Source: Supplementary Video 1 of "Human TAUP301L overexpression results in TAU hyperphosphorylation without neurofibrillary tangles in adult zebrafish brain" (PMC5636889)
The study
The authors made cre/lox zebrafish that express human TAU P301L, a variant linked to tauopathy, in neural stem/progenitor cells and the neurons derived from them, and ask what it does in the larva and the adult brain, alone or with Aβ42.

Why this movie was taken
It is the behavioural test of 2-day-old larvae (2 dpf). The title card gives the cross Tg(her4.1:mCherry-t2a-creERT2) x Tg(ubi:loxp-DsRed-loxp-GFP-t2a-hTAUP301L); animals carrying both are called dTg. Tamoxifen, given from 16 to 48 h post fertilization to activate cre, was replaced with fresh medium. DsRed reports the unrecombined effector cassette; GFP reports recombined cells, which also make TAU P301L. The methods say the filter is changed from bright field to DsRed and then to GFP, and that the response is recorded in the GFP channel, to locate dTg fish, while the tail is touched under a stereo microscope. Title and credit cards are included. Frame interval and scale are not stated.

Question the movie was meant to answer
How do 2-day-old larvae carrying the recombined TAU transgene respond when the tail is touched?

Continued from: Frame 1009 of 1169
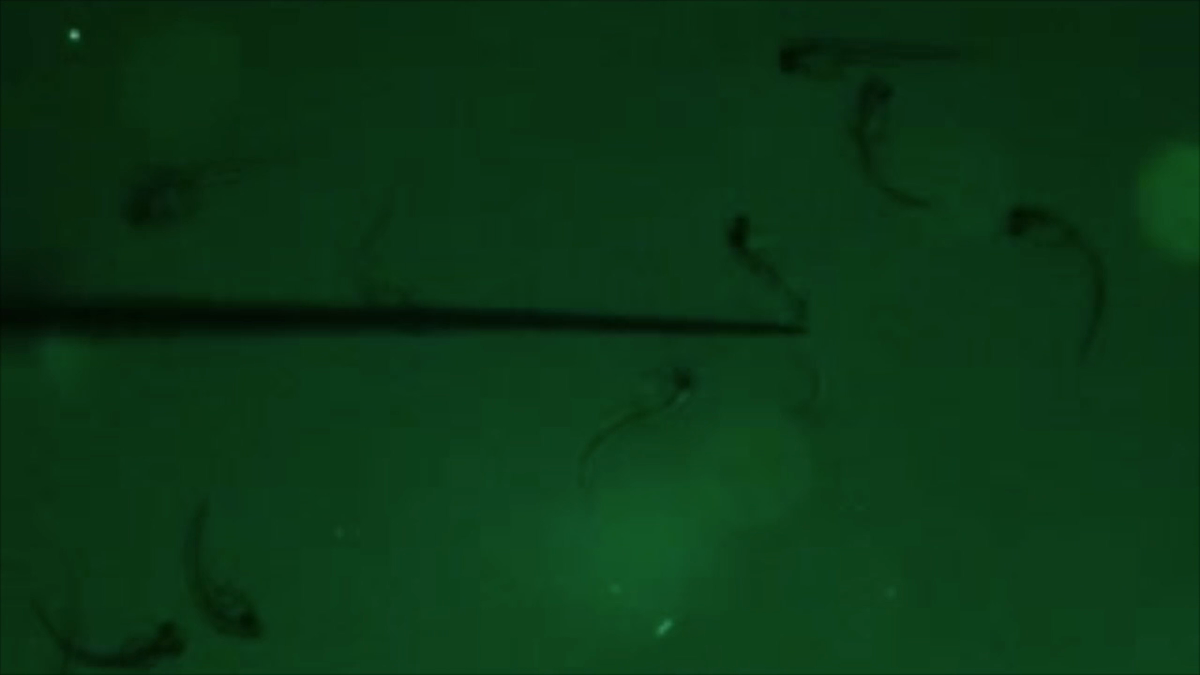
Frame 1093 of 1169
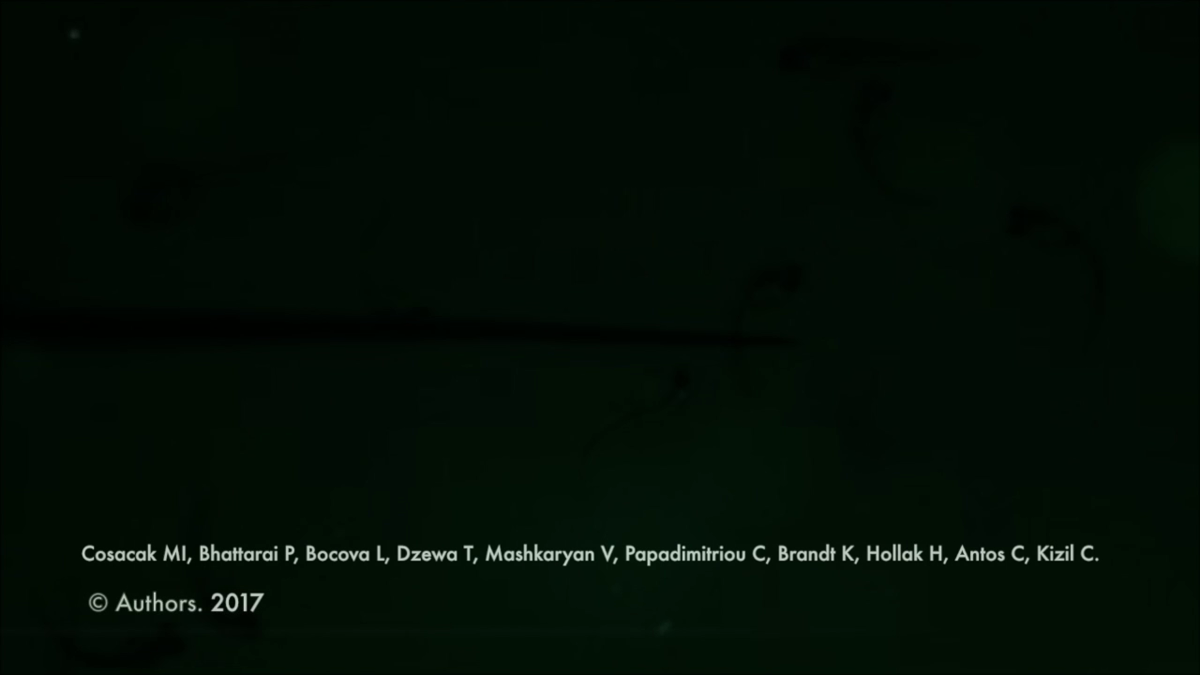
The second GFP-lined larva escapes. Its faint remnant disappears, and a dark blur crosses the dish in three successive pictures, moving half a body length or so each time away from the probe, until it leaves the view some 1.4 body lengths from where the larva's head had been. The tip stays behind near the larva's former tail position, so it did not push the animal. The blur is too fast to show GFP, but it starts as the larva vanishes and no other animal is missing. A second GFP carrier therefore has working sensory input, spinal output and muscle.

A larva with no visible GFP then receives the touch, giving the first potential comparison, and it shows no sustained escape. With the probe at its tail, its body shortens and turns from slanting to nearly upright, then abruptly to a curve, while its head moves about a third of a body length. A weak trunk contraction could do this, but the moving tip could also have turned it. A weak response is therefore not confined to visible GFP carriers. Recombination hidden by posture, dim light or sparseness remains possible, as do tamoxifen and general ill health. The GFP-marked larva below the tip and the other untouched siblings stay put until the closing fade. These few, uneven touches establish neither a TAU defect nor its absence.

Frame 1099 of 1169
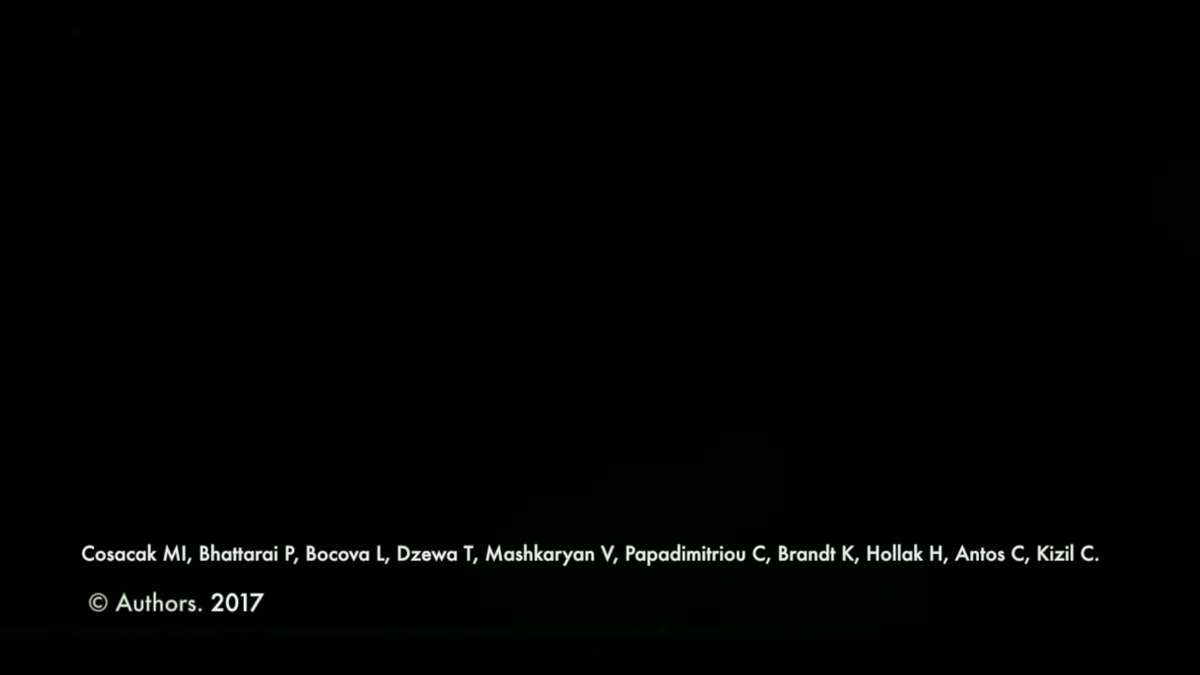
The larvae give no further response before the recording closes: the last touched animal keeps its curve at the probe, and the larva below the tip holds its place until both are lost in the fade to the credits. The disappearing fluorescence is an edit and not loss of GFP or TAU.

The movie therefore ends with GFP carriers that can respond. The first marked dTg larva probably swam a short loop, one GFP carrier swam a brief bout after touch, and a second left the view, so recombination in some neural cells does not by itself abolish the sensory-to-motor pathway at this age. Their circuits may contain too few TAU-expressing neurons, or the protein may have had too little time to damage axons and synapses. The clearest weak response came from a GFP-dark sibling, which leaves stimulus strength, tamoxifen and general health as explanations. Subtler deficits in latency, bend angle or swim distance would need high-speed recording of many genotyped larvae.

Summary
Tail touch excites Rohon-Beard neurons, which drive spinal and hindbrain circuits; in wild-type larvae, trunk contractions and a swim follow. Here, larvae with pigmented eyes and large yolks, many of them curved, rested without visible movement before touch (frames 142–658, with a held still under the caption before 649). DsRed showed most to be effector carriers, with one nearly dark and one dim (256–376). From 379, GFP marked recombined cells along the back or in the head of a few larvae, fitting her4.1-active progenitors and their progeny, which should also make TAU P301L. The first marked dTg larva probably swam a tight loop, about 1.3 body lengths of path, continuing while the probe was withdrawn (731–799), and then only turned under renewed probing (799–835). After a break in which the group rearranged (868), one GFP-positive larva left its place after tail touch, swam for about six pictures and came to rest nearby (923–975). A second vanished from the probe and crossed the dish as a blur until it left the view (1007–1033). A GFP-dark larva then turned without clearly escaping. Credits followed (1099).

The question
The larvae carrying recombined transgene can respond: all three touched GFP carriers moved after touch, two clearly by swimming (923–975, 1007–1033) and the first probably so, in a short loop (731–799). Recombination in some neural cells therefore does not abolish escape at 2 dpf. The movie cannot show whether escape is normal or weakened. Few larvae were touched, contact varied, new pictures come only about every eighth frame so bends are not resolved, one swim runs out of view, and the only GFP-dark comparison responded weakly (1035–1093). In another line, pan-neuronal HuC-driven TAU P301L did impair escape at 48 h, scored as swimming at least three body lengths (PMC5855975), so the number and kind of TAU-expressing neurons may matter. In the paper's companion movie at 4 dpf, larvae labelled non-transgenic, DsRed-only and dTg all left their places during touch testing. Here no labelled wild-type or untreated larva is touched, so TAU effects cannot be separated from tamoxifen, health or stimulus strength.

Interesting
1. Many larvae, including GFP-dark ones, hold a sideways curve at rest (142–799). Tamoxifen, late release from the chorion or an axial defect could cause it and weaken or curve swimming, perhaps including the first larva's loop. The curve is clear, its cause uncertain. Score curvature and swim path in genotyped siblings with and without tamoxifen, dechorionated at the same time.

2. GFP is restricted to lines along the back or head patches and differs between larvae (379–1009). Escape might depend on which circuit neurons recombine. Mosaicism is likely, the link to behaviour speculative. Film touch at high speed, then stain the same larvae for human TAU and neuronal and glial markers.

3. One grouped larva has signal mainly in its head and back, with a nearly dark yolk (256–376), and no visible GFP. It may carry only the driver, seen through mCherry, making it a useful control for creERT2 and tamoxifen. Confidence is low to moderate: the place fits her4.1, but its colour overlaps that of DsRed siblings. Spectral imaging and PCR genotyping would test this.

